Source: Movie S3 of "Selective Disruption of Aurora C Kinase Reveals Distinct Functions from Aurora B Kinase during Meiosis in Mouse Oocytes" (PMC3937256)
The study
Mouse oocytes contain two closely similar kinases, Aurora B (AURKB) and Aurora C (AURKC), either of which can be the catalytic subunit of the chromosomal passenger complex. The authors inject oocytes with cRNA for AURKC mutants and test what each kinase does in meiosis I.

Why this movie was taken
It follows one living oocyte expressing AURKC-LA, a mutant with leucine 93 in the ATP-binding pocket changed to alanine, designed to disrupt AURKC selectively. Single panel, bright field overlaid with fluorescence: green is AURKC-LA-GFP (the mutant protein), red is H2B-mCherry (chromosomes). Oocytes were matured in vitro at 37°C and imaged with a 20× objective. Per the caption, imaging began at nuclear envelope breakdown (the methods say acquisition started at the GV stage). One frame every 20 min; the printed clock (h:min) runs from 01:00 to 16:40. Scale bar 50 µm.

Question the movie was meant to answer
How do the chromosomes and the cell as a whole behave during meiotic maturation when AURKC-LA is expressed?

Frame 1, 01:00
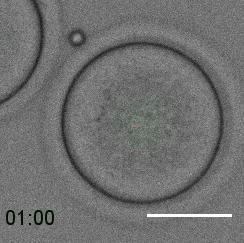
This is a fully grown mouse oocyte, one large cell inside its glycoprotein coat, the zona pellucida, resuming meiosis I after its long prophase arrest. Normally, CDK1 activation breaks down the nucleus (germinal vesicle), and microtubules build a spindle without centrioles around the paired homologous chromosomes (bivalents). The bivalents attach and align over several hours. The spindle moves to the cortex, APC/C activation triggers homolog separation, and an asymmetric division expels a small polar body. The chromosomal passenger complex supports this by destabilising wrong kinetochore attachments, sustaining checkpoint signalling and later helping cytokinesis. AURKB or AURKC can be its kinase, so AURKC-LA tests what happens when AURKC function is selectively disturbed, probably by a mutant that competes for the complex's partners.

At 01:00 the oocyte is round and undivided, with no polar body. H2B-mCherry marks only a small, dim patch of chromatin near the cell centre, so the chromosomes have not moved to the cortex. AURKC-LA-GFP is a faint central haze, showing some mutant protein but no clear chromosome enrichment at this resolution. No distinct germinal vesicle is visible, which fits the stated breakdown and early prometaphase I, though the weak contrast cannot prove it. Spindle microtubules are unlabelled.

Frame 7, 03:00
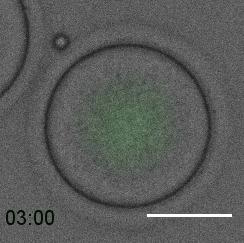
The oocyte is accumulating AURKC-LA, most likely because its ribosomes are translating the injected cRNA faster than the protein is degraded. AURKC-LA-GFP climbs steadily over these two hours, from a faint haze to a broad central cloud, so the dose of mutant kinase is still rising while prometaphase should be under way. The cloud is far wider than a germinal vesicle or spindle, which points to a mostly soluble cytoplasmic pool. Its fade toward the cortex probably reflects the cell being thickest in the middle, rather than true exclusion. A smaller fraction bound to chromosomes could be hidden beneath this pool.

The cell remains round and undivided, with no polar body or cortical bulge. That is expected this early, since normal oocytes are still assembling a bipolar spindle and sorting attachments, so it is not yet a mutant effect. H2B-mCherry is no longer discernible, probably because the chromosomes are out of focus or masked by the GFP, so alignment cannot be judged.

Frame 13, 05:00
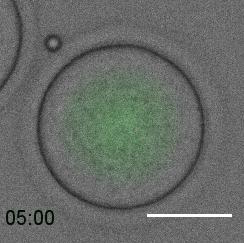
The oocyte is still loading up with AURKC-LA and shows no sign of leaving meiosis I. AURKC-LA-GFP rises gradually throughout these two hours with no plateau, so synthesis from the injected cRNA still outpaces loss. Its cloud also widens, probably because thinner cytoplasm nearer the cortex now contains enough protein to detect, not because the kinase is moving outward. Any effect of the mutant may therefore strengthen with time, as more of it competes with endogenous AURKC, and possibly AURKB, for INCENP and the other passenger-complex subunits.

The cell stays round, with no cortical bulge, furrow or polar body. Mouse oocytes typically reach anaphase I roughly 7 to 10 hours after nuclear envelope breakdown, so at about 5 hours this fits ordinary prometaphase or early metaphase and cannot yet be called an arrest. No compact H2B-mCherry-marked chromosome mass is distinguishable, so alignment and spindle migration remain unknown.

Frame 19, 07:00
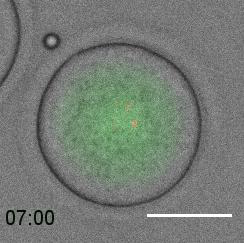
The chromosomes are still deep in the oocyte at about 7 hours, when a normal meiosis I spindle has usually reached the cortex; in other work it migrates 4-7 hours after nuclear envelope breakdown (PMC6168559). H2B-mCherry begins to pick them out from 05:40, intermittently as focus shifts, and by 07:00 it marks two main spots roughly 10 µm apart, with fainter specks around them. The reporter has probably accumulated enough on chromatin to show above the AURKC-LA-GFP.

The spots are only the brightest parts of a larger group. The wider-field movie of this same oocyte (Movie S5) displays fainter chromatin, and at 07:00 it shows one roughly round cluster about 22 µm across, some 5 µm from the cell centre. The control oocyte (Movie S1) has by then held a narrow plate, about 24 by 14 µm, since about 05:20. The round cluster could be bivalents still in prometaphase, as expected if disturbed passenger-complex activity leaves wrong attachments uncorrected, or a plate seen face-on. Misalignment is therefore only a suspicion.

AURKC-LA keeps accumulating, with no clear enrichment on the chromosomes. The cell stays round without a polar body, which is still within normal timing for anaphase I.

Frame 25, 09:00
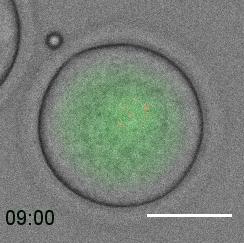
The oocyte is still in meiosis I at 9 hours, and its chromosomes have not taken on the narrow bar of a plate seen edge-on. H2B-mCherry shows four masses within about 13 µm at 07:20, one bright cluster at 07:40 and 08:00, then scattered spots again over roughly 18 µm by 09:00. These are changing bright peaks rather than chromosomes gathering and dispersing: the wider-field movie of the same oocyte (Movie S5) shows one continuous, roughly round group, 20-25 µm across, from 07:20 to 09:00.

This group is smaller than the 35-43 µm spread of the control's early prometaphase chromosomes (Movie S1) and about as wide as the control's finished plate is long. It could therefore be a plate or chromosome ring seen face-on. It could also be bivalents that have not aligned, which would fit AURKC-LA displacing active kinase from the passenger complex and slowing the release of wrong kinetochore attachments. A single projected view cannot separate the two.

The group shifts only about 5 µm off-centre over these two hours and remains far from the side cortex, so spindle migration has made little progress in this plane. No two groups separate steadily and no furrow or polar body forms, which is getting late but is not yet an arrest. AURKC-LA remains abundant and mostly diffuse.

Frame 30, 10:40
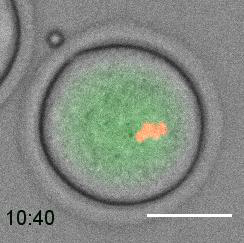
The chromosomes narrow from a round group into a bar and shift off-centre, so by 10:40 they look like a metaphase plate carried by a migrating spindle. H2B-mCherry brightens and joins into one mass by 09:40, forms an open cluster at 10:00 and is compact by 10:20. At 10:40 the mass is an uneven bar about 20 by 10 µm, displaced roughly 15 µm from its 09:00 position and still some 20 µm from the nearest side cortex.

Two processes could make the bar. Off-plate bivalents may have congressed, or a plate already formed may have turned from face-on to edge-on. The second is plausible because the group's length hardly changes, at 20-23 µm, while its width roughly halves. Turning would also stack chromatin along the line of sight and raise the reporter's brightness. The bar is close in shape to the plate of the control oocyte (Movie S1), about 24 by 12-14 µm, but appears some five hours later by the clock.

The displacement fits late, actin-driven spindle migration, but spindle rotation or drift could contribute. The bar points roughly toward the cortex, whereas a plate on a radially aligned spindle would lie across that direction, so the spindle may not yet point outward.

No two groups separate and no furrow forms, so meiosis I is now late. AURKC-LA-GFP no longer clearly rises and shows no chromosome enrichment.

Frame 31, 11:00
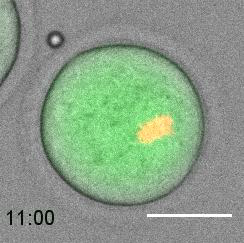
The chromosomes stay together as one mass and creep toward the side cortex, so the oocyte still appears to be in late prometaphase or metaphase I at 11 hours. The H2B-mCherry mass moves only about 2-3 µm and remains roughly 16 µm from the nearest cortex, while its long axis tilts by about 10°. This fits continued slow spindle migration with some rotation, though drift could produce shifts this small. No gap opens between two chromosome groups and no furrow or polar body forms, so anaphase I is not evident.

The sudden rise in AURKC-LA-GFP, to nearly twice the earlier signal in one frame, is probably not a burst of translation: the neighbouring oocyte brightens in the same frame, pointing to an acquisition or display shift. The chromosome mass also looks fuller and less notched in that frame, so this cannot be read as closer packing of bivalents. Nor does the stronger overlap of GFP with chromatin show that the mutant has been recruited there. The signal now reaches the cortex, which supports a mutant kinase spread through the whole cytoplasm.

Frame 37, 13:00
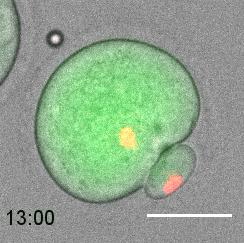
The oocyte enters anaphase I and pushes out a polar body, so expressing AURKC-LA has not blocked this cell in metaphase. The chromosomes stay together through 12:00, then the H2B-mCherry mass splits in two by 12:20. The sets are about 16 µm apart then, 31 µm at 12:40 and 38 µm at 13:00, presumably driven by APC/C activation, separase cleavage of arm cohesin and spindle elongation. The cortex bulges and furrows beside the outer set at 12:40 and encloses it by 13:00, although completed abscission is not shown.

The division looks late, and chromatin trails between the sets at 12:40, hinting at lagging chromosomes, but individual homologs cannot be resolved. The bar turned to lie across the eventual division axis, so it was probably a rotating metaphase plate rather than a persistently misdirected one.

AURKC-LA-GFP shows no clear midzone band, where active passenger complex normally gathers, but this resolution could miss it.

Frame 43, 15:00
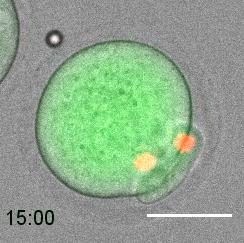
The oocyte finishes pinching off its first polar body and appears to be moving toward metaphase II. By 13:20 it rounds up and a continuous dark cortex separates it from the polar body, which fits a closed contractile ring, though a thin midbody bridge could remain unseen. Some passenger-complex function is probably sustained by AURKB or residual AURKC, and possibly by AURKA, which can take over in the complex when both others are absent (PMC11461192).

The polar body flattens against the oocyte, and from 14:20 the two increasingly overlap. By 15:00 their shared border is hard to trace, but the polar body's own edge still shows across the oocyte, so it has more likely rolled over or under the cell than fused back; retraction is not excluded.

The H2B-mCherry sets come from 38 to about 29 µm apart by 13:40, then to 26 µm. The oocyte's set drifts toward the cortex and neither set forms a visible nucleus, as expected when CDK1 activity returns. The oocyte's set looks irregular at 14:40 but round at 15:00, and faint specks lie between the sets at 14:20-14:40 but not at 15:00. Because alternate frames are focused differently, neither change need be real. The specks follow the bright border of the polar body, so they are weak evidence for lagging chromosomes.

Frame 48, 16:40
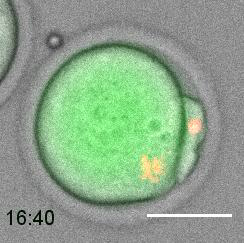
The chromosomes left in the oocyte open out from their post-anaphase clump, probably as a meiosis II spindle forms and pulls on individual sister-chromatid pairs. The H2B-mCherry mass was round and about 13 µm wide at 15:00; by 15:40, in a comparable focal setting, it has clear projections. By 16:40 it is a ragged cluster about 16 µm across, with two uneven columns and fainter pieces nearby. Raggedness now appears in both alternating focal settings, so it is not just blur. The polar body's chromosomes stay compact, as expected without an organised spindle.

No tidy metaphase II plate is visible over 4 hours after anaphase I. Weakened error correction under AURKC-LA could explain this, but so could ordinary prometaphase II or an obliquely viewed plate. The columns do not separate steadily, so they are no evidence for anaphase II. Faint specks along the polar body's border show again at 15:20 and 16:00 but not in the frames focused differently, so whether they are stray chromatin stays open.

A distinct border separates the polar body from the oocyte, arguing against retraction. The polar body slides along the oocyte, taking the two chromosome sets from 26 to about 36 µm apart. AURKC-LA-GFP remains mostly diffuse. This oocyte completed meiosis I, but late; misalignment before anaphase is possible but not shown, and one cell cannot establish that the mutant caused either.

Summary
A mouse oocyte in meiosis I must attach its bivalents correctly, carry the spindle outward, separate homologs and keep nearly all its cytoplasm. The passenger complex, using AURKB or AURKC, helps correct attachments, sustain checkpoint signalling and complete cytokinesis. Here AURKC-LA-GFP accumulated from 01:00 as a mostly diffuse pool, while the cell stayed undivided. From 05:40 to 09:00 H2B-mCherry showed changing spots near the centre. The wider-field movie of the same oocyte (Movie S5) shows that, at least from 07:00, they were the brightest parts of one roughly round group, 20-25 µm across. From 09:40 to 10:40 this group narrowed to a bar and moved off-centre, by congression or by a plate turning edge-on, with late spindle migration. The bar rotated, and split by 12:20 as homolog separation began. The cortex furrowed by 12:40 and enclosed the outer set in a polar body by 13:00. The oocyte rounded up by 13:20. Its remaining chromosomes stayed condensed, then opened into a ragged cluster by 16:40, probably on a forming meiosis II spindle. The polar body remained a distinct cell.

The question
The movie answers partly. At the whole-cell level it is clear: this AURKC-LA-expressing oocyte completed anaphase I (12:20-13:00) and kept a separate polar body at 16:40, so neither a permanent meiosis I arrest nor a lasting cytokinesis failure occurred in it. The AURKC-DN oocyte of Movie S4 instead formed a polar body by 10:40 that later sank back, and a review reports the same contrast between the two mutants (PMC4542505). Anaphase at about 12 hours is later than the 7-9 reported in other work (PMC6168559).

Chromosome alignment is less clear. The control oocyte (Movie S1) held a narrow plate from about 05:20, but this oocyte showed a similar bar only at 10:20. The earlier round group could have been unaligned bivalents or a plate seen face-on. Misalignment under AURKC-LA is better shown in Movie S2, where chromosomes lie apart from the main mass for hours. Shifting focus and low resolution hide lagging homologs, and chromosome counts are unknown. The neighbouring oocyte in Movie S5, with less AURKC-LA-GFP, had not divided by 16:20, so outcome varies between cells and does not simply follow dose. One cell cannot assign the delay to AURKC-LA.

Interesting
1. Anaphase began before the chromosomes visibly reached the cortex: at 12:00 their edge was still about 11 µm from the nearest side cortex. Some later displacement is normal, since spindles move a further 8-9 µm after anaphase onset and push out the polar body (PMC6168559). What stands out is that the inner set did not follow outward, so the sets lay 38 µm apart at 13:00, and the polar body looks large, roughly 35 by 20 µm. Post-anaphase migration may have been weak and spindle elongation long. Confidence is low to moderate. Measuring spindle-cortex distance and polar body volume in 3D, with labelled tubulin and controls, would test this.

2. The oocyte's chromosomes loosened from their anaphase clump but remained ragged at 16:40, while the polar body's set stayed compact. Error correction may also be weak in meiosis II, or the cell may simply need longer. Confidence is low. Imaging longer, then staining the spindle and kinetochores and counting chromosomes, would separate these.

3. AURKC-LA-GFP showed no evident enrichment on chromosomes or midzone, whereas AURKC in other work lies at the inter-chromatid axis and kinetochores (PMC11461192). Since AURKC-LA is thought to act by occupying the passenger complex (PMC4542505), excess free protein hiding a small bound pool is more likely than failure to bind. Confidence is low at 20×. Confocal comparison with wild-type AURKC-GFP at matched doses, plus INCENP pull-down, would test this.

